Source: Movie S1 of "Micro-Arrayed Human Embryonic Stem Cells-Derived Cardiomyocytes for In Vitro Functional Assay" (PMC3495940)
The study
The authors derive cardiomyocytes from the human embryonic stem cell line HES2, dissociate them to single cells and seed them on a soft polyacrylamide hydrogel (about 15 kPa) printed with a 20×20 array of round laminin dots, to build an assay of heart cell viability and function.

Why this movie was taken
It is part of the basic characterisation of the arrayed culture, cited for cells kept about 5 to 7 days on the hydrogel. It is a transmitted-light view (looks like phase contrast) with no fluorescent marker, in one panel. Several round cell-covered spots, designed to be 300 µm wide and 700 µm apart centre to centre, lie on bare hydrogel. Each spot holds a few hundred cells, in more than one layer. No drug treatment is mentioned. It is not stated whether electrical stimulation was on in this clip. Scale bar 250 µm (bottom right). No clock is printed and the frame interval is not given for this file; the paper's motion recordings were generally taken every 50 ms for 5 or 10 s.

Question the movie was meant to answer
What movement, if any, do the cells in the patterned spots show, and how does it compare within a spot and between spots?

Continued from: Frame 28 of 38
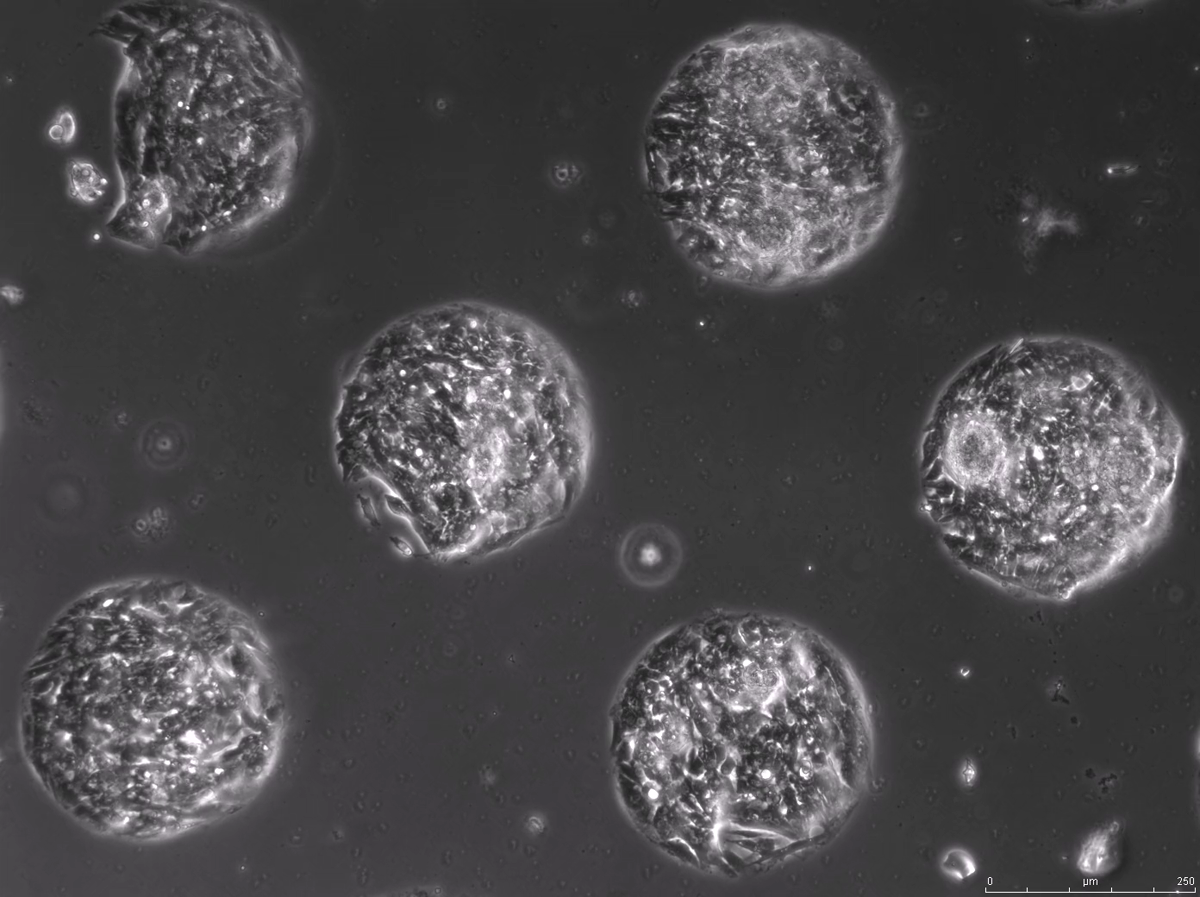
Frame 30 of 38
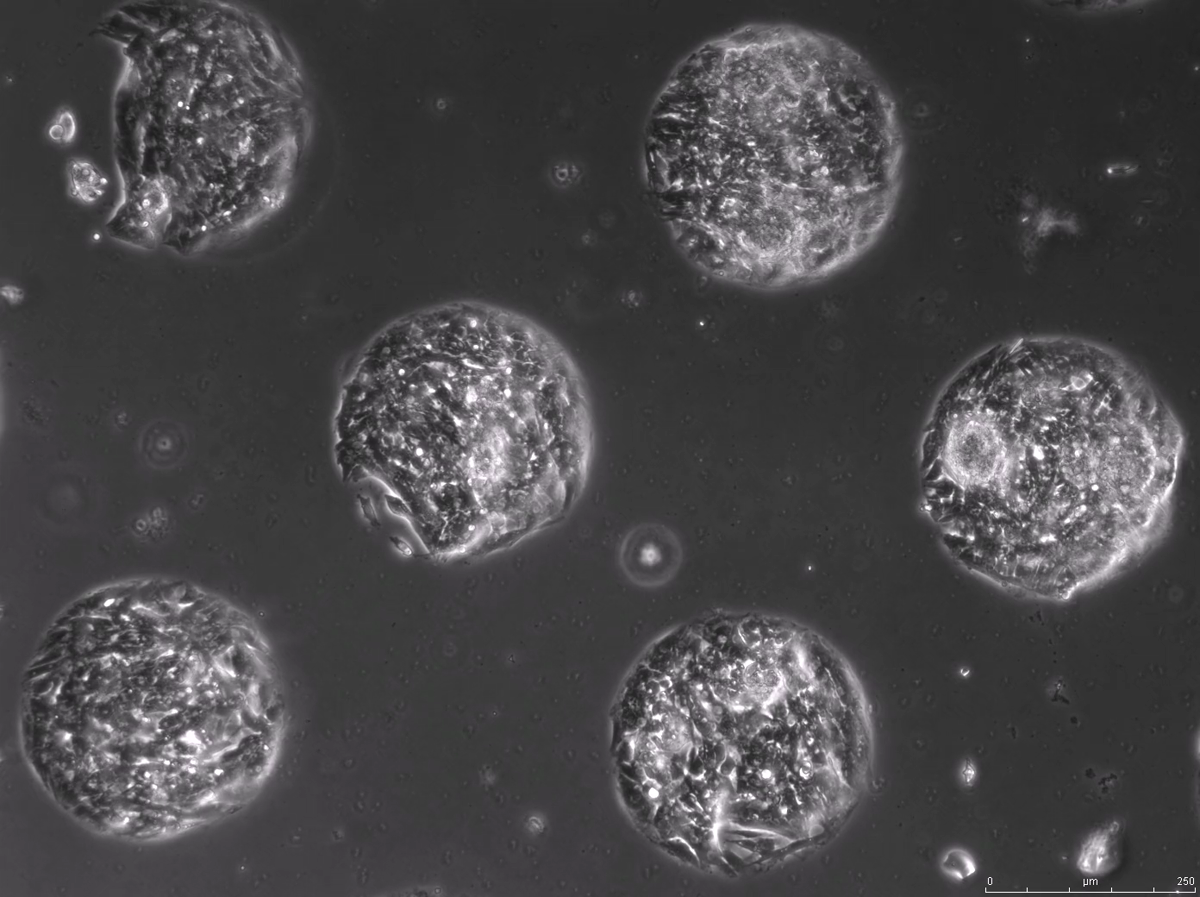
Cardiomyocytes in the central island relax, and those in the bottom island contract once more. In the first step the central island releases about half its shortening while the right-hand and lower-left islands finish returning. In the second, the central island reaches its compact resting form and the bottom island draws inward within one frame, by up to about 2 µm. Cells through more than half of the bottom island take part, so this is weak shortening across the island and not motion of one patch alone.

The bottom island has now contracted five times at six to seven frames, and the central island five times at a similar spacing. They differ in phase, so similar intrinsic rates rather than common timing probably explain the match.

The upper-right, right-hand, lower-left and upper-left islands are at rest by the end. The larger clump and the rounded pair beside the upper-left margin both twitch in the first step, a chance overlap of rhythms that were separate earlier.

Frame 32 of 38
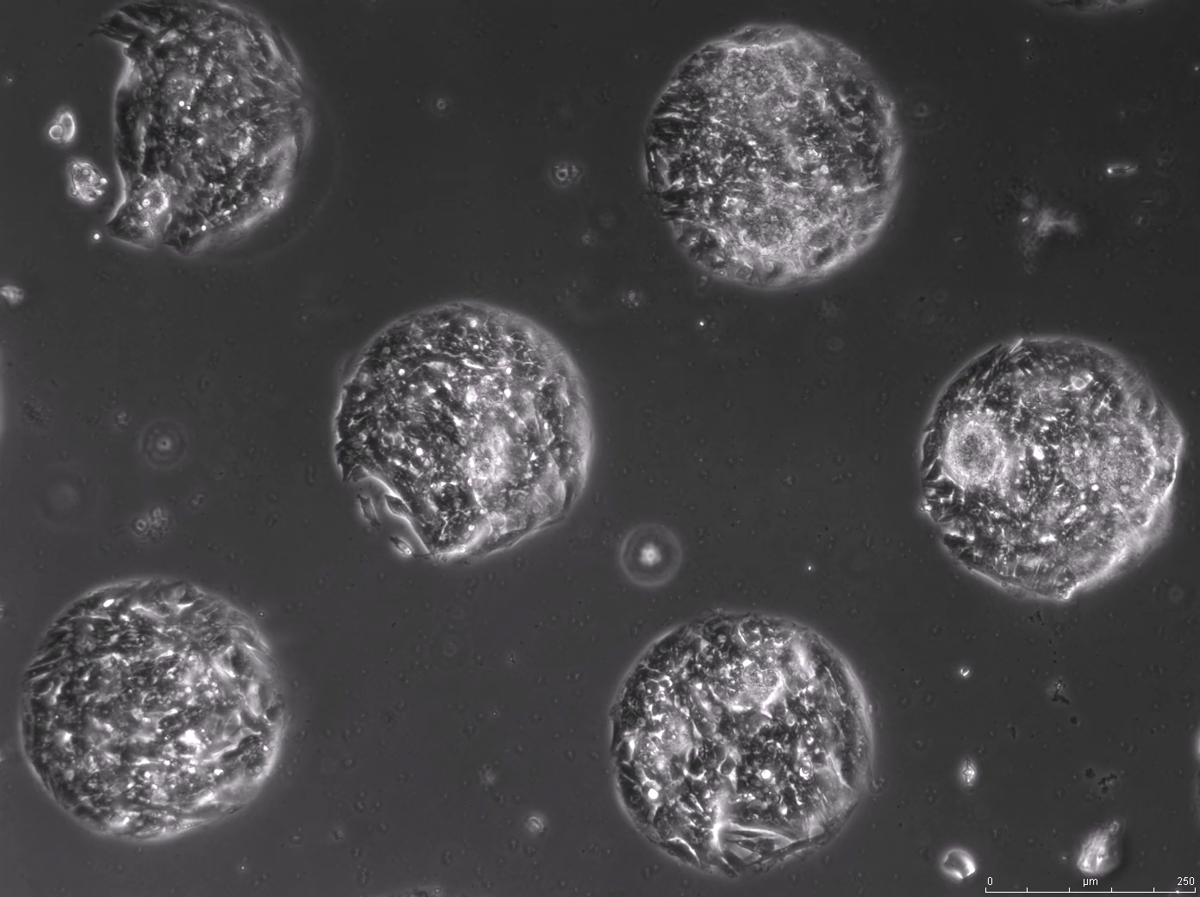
Cardiomyocytes in the upper-right and upper-left islands contract together, each on its own cycle. Both begin to draw inward in the first step and reach full shortening in the second, by up to about 3.5 µm in the upper-right island and about 2 µm in the upper-left. The upper-right onset comes about six to seven frames after its last, the upper-left one ten frames after its last, so their overlap here is probably coincidence between unequal periods.

The bottom island stays shortened in the first step and relaxes in the second, while the lower-left island begins to shorten. The right-hand and central islands rest, with their mound and compact patch in resting form.

The upper-right island's blended pattern at its peak comes from cells being pulled inward and tilted across most of the island, with its rim drawn in by about 1 µm. Its small cells are therefore moving with the tissue, and phase contrast changes as they do so.

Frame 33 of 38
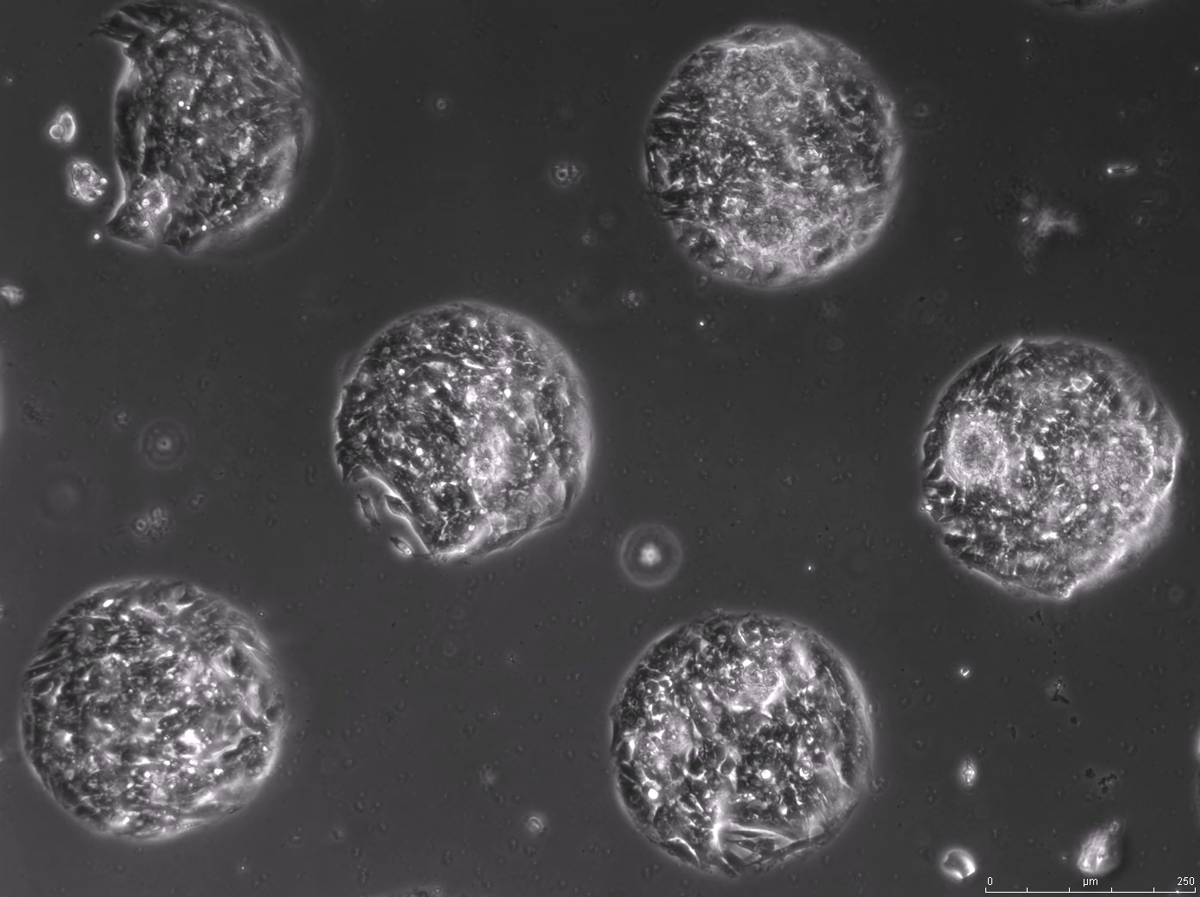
Cardiomyocytes in the right-hand island now contract in a single step, as those in the upper-right island start to relax. Cells across nearly the whole right-hand island draw inward by up to about 3.5 µm: the mound moves toward the island's middle and its rim softens, small cells below it travel furthest, and the island's edge comes in by about 1 µm. Displacement is smallest near the centre, where opposing pulls converge. Differences in cardiomyocyte content, thickness or attachment probably set how far each part moves.

The lower-left island, which began one frame earlier, reaches full shortening in the same step. It trailed the right-hand island at earlier beats, so the two are drifting past each other and were never locked together.

The upper-right island has released about a third of its shortening, and the upper-left island is also letting go, as calcium clearance would allow. The central and bottom islands rest. The central island's next beat has not yet begun.

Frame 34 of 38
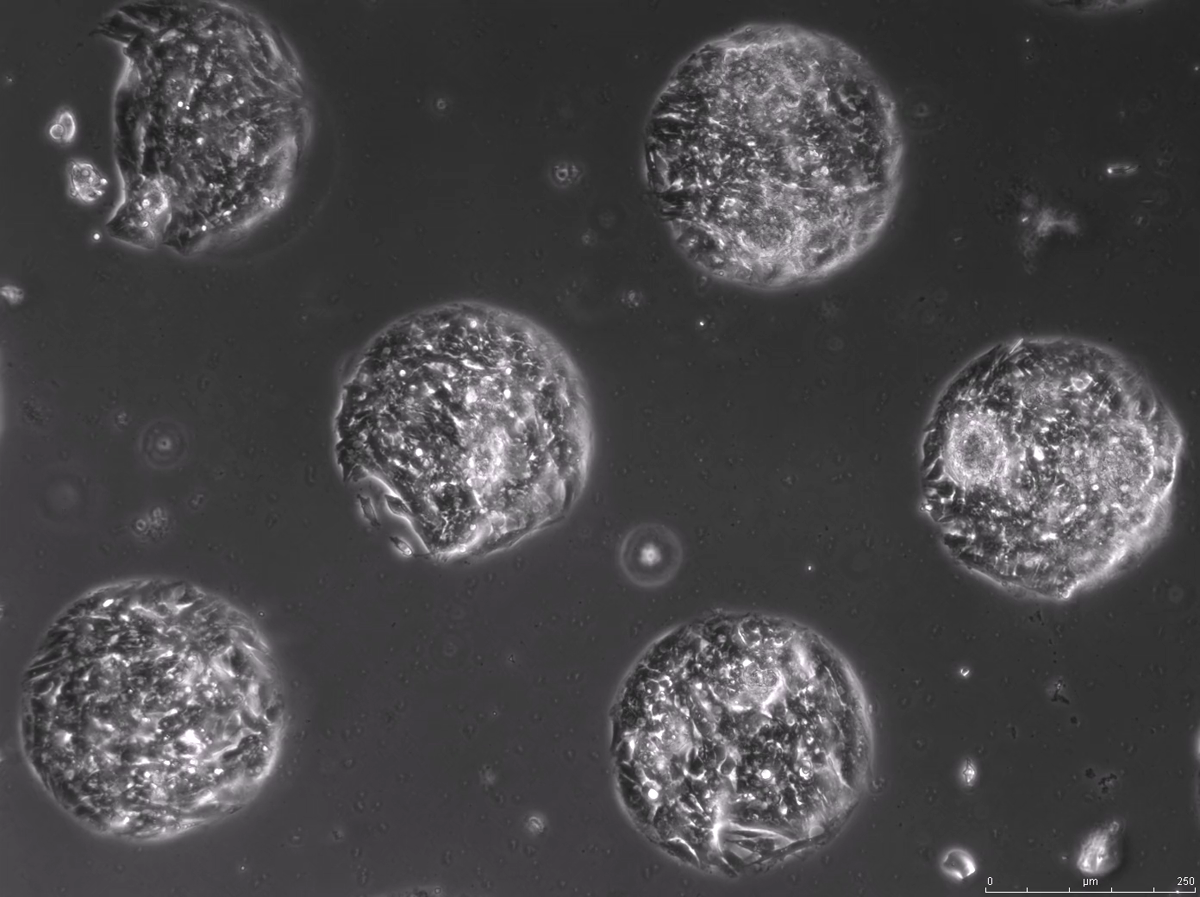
Cardiomyocytes in the central island contract as the upper-right island completes its relaxation. The central island's cells draw inward by just under 2 µm and its compact patch loosens as it is displaced, with the pull reaching more than half of the island and, faintly, its rim. In the upper-right island the lower patch and the streak above it return to their resting pattern, probably because calcium clearance lets cross-bridges detach and the strained tissue and gel recoil. The upper-left island also returns to rest.

The right-hand island has released about a quarter of its shortening, and the lower-left island slightly less, so both are past their peak. The bottom island rests.

The central island now follows the upper-right one by about two and a half frames, compared with nearly four at the start. This steady narrowing favours independent pacemakers with slightly different periods over a shared pulse followed by a fixed delay. The larger clump beside the upper-left margin twitches again at its own rate.

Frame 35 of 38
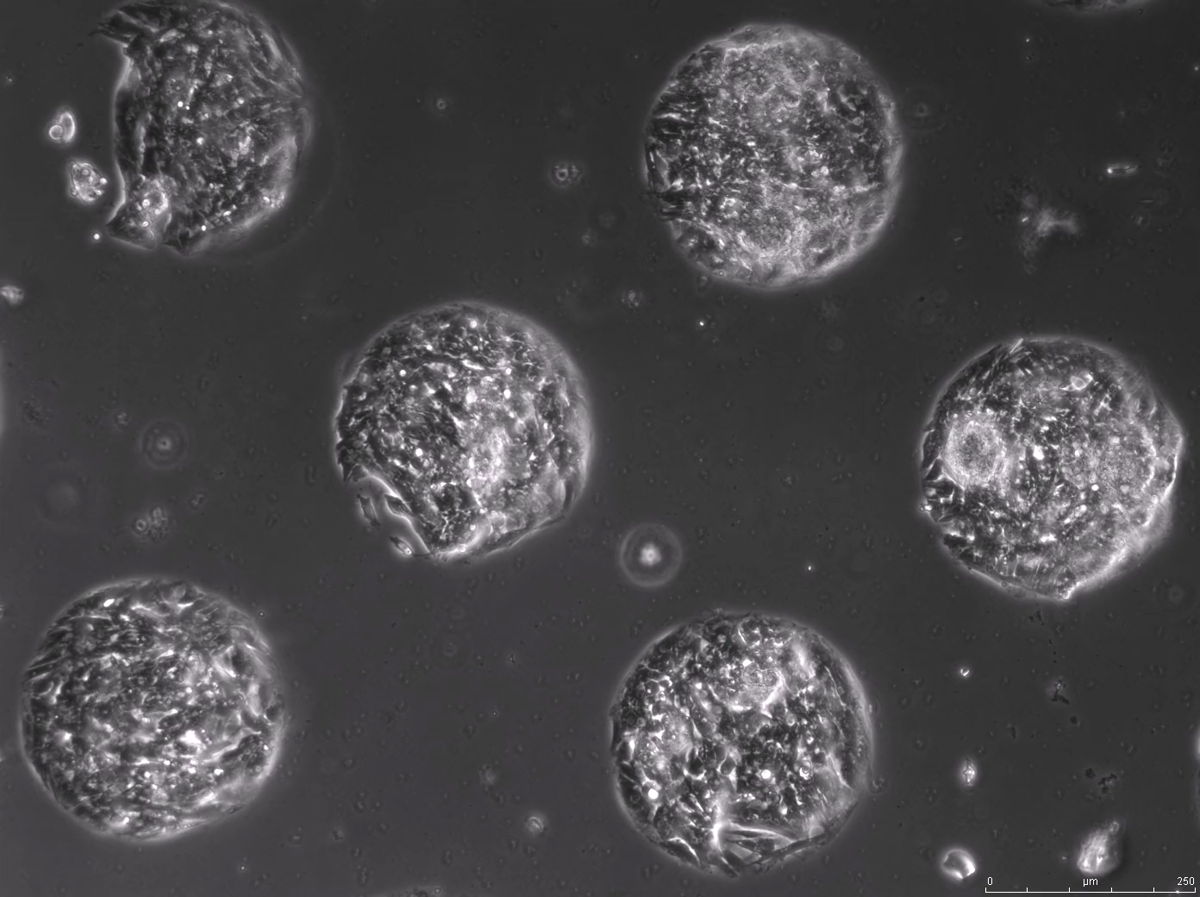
Cardiomyocytes in the right-hand and lower-left islands relax together, while the central island remains contracted. The right-hand mound moves back outward, its narrow form and sharp ring return, and small cells below it travel the furthest, as calcium clearance would let the strained tissue recoil. In the lower-left island bright clusters fade and streaks sharpen as its cells move outward too. The same fading accompanied its earlier returns, so it marks relaxation.

Both islands needed about two frames to let go and complete most of that return in this step. Their edges move back by half a micrometre or more, showing that the gel and laminin attachments stretch and recover elastically.

The central island is at its peak shortening. The upper-right, upper-left and bottom islands rest. The right-hand island trails the upper-right one by about a frame, less than at the first beats, when it contracted about two frames later. Their rhythms are therefore drifting closer, which again argues against a common fixed trigger.

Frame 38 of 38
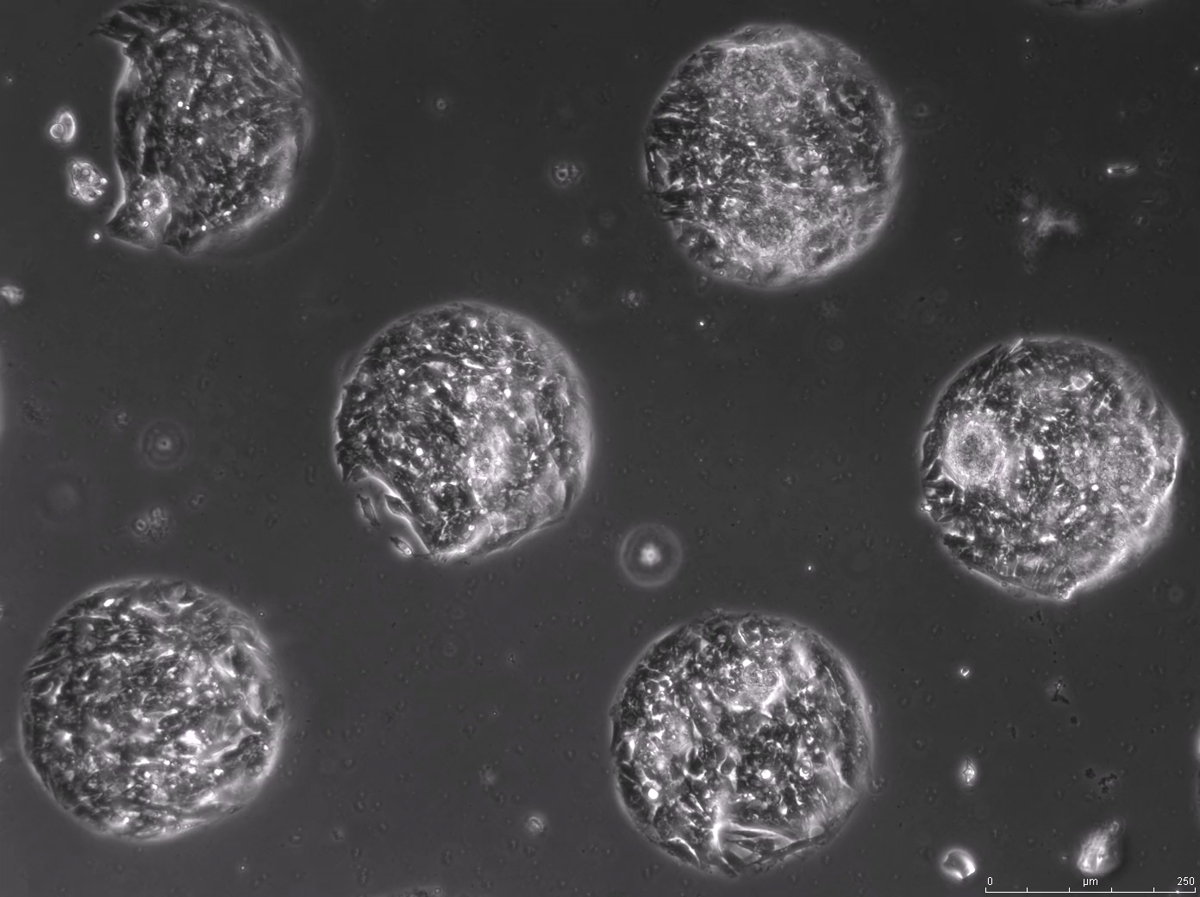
Cardiomyocytes in the central island relax, and those in the upper-right island begin another contraction in the final frame. The central island returns almost fully in the first step and makes a small last movement in the next, its patch compact again. In the last step cells across the upper-right island draw inward by up to about 2 µm, partway through shortening, six to seven frames after its previous onset. The rounded pair beside the upper-left margin twitches too.

The right-hand, lower-left and upper-left islands rest. The bottom island's next beat, due about now, has not appeared, so it may be late or skipped, but the clip ends too soon to tell.

Overall, all six islands beat with an inward pull shared through much of each island. Five repeat every 6.5 to 7 frames and the upper-left one about every 10, with offsets that drift. This fits separate pacemakers and is hard to reconcile with one pacing train capturing every island. Cell-free gel therefore seems to isolate the islands electrically.

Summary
Human embryonic stem cell-derived cardiomyocytes sit in islands on laminin dots, because the bare gel gives integrins little to hold. In cardiomyocytes generally, an action potential raises calcium, myosin shortens the cell, and calcium removal lets it relax.

All six islands beat repeatedly. Cells draw inward for two to three frames, then return to the same resting form for longer. Contractions occupy about frames 4–5, 11–12, 18–19, 25–26, 31–33 and 38 in the upper-right island; 1, 6–7, 13–14, 19–21, 26–27 and 33–34 in the right-hand; 1–2, 6–8, 13–15, 19–21, 26–28 and 32–34 in the lower-left; 1–3, 8–9, 14–16, 21–22, 28–29 and 34–35 in the central; 4–5, 10–11, 17–18, 23–24 and 30–31 in the bottom; and 1–3, 11–13, 21–23 and 31–33 in the upper-left. No lasting remodelling is visible. Without a known frame interval, I cannot give beats per minute. At 50 ms per frame the beats would be about 0.33 to 0.5 s apart, faster than the 0.75 to 3.9 s reported for other clusters of these cells (PMC8178324), so the real interval is probably longer.

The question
The movie answers this well. Within an island, most of the cells move together, toward the middle, but unevenly. The largest displacements are about 3.5 µm in the upper-right and right-hand islands, under 3 µm in the lower-left and about 2 µm in the others. The right-hand mound moves about 1.6 µm and cells below it about twice that. Rims yield too, by about 1 µm in the two strongest islands and less elsewhere.

Between islands, rhythm and phase differ. The upper-right, right-hand, central, lower-left and bottom islands repeat every 6.9, 6.7, 6.6, 6.5 and 6.5 frames, and the upper-left every 10. Their offsets drift: the bottom island starts with the upper-right one at frame 4 but leads it by nearly two frames by frame 30, and the central island's lag behind the upper-right one shrinks from nearly four frames to two and a half. Separate pacemakers are strongly favoured. One pacing train capturing every island would give one period and fixed offsets.

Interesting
First, five islands keep similar but unequal periods. Similar intrinsic rates suffice, and the drift argues against locking, but weak interaction by strain through the gel is possible, since cardiomyocytes have been reported to entrain one another through substrate deformation (PMC8313529). Confidence in the drift is good, in the absence of any weak coupling low. Longer timestamped recordings at several island spacings and gel stiffnesses would test this.

Second, the two small groups of cells beside the upper-left island, a rounded pair and a larger clump, twitch by about a micrometre every 4.6 and 5.1 frames, faster than any island. Other loose cells stay still. In other work some isolated cells beat faster than any cluster (PMC8178324), which may apply here. I am confident of the motion, less so of its cause. Calcium imaging of groups of different size would test whether rate falls as groups grow.

Third, the upper-left island has a concave edge and is the slowest. Its cells may have detached under tension, or never covered the dot, and fewer or different cardiomyocytes could slow its pacemaker. The shape and rate are clear, their origin and any link a guess. Following islands from seeding, with laminin labelling, troponin T and connexin 43 staining, and traction measurements with and without blebbistatin, would distinguish these.

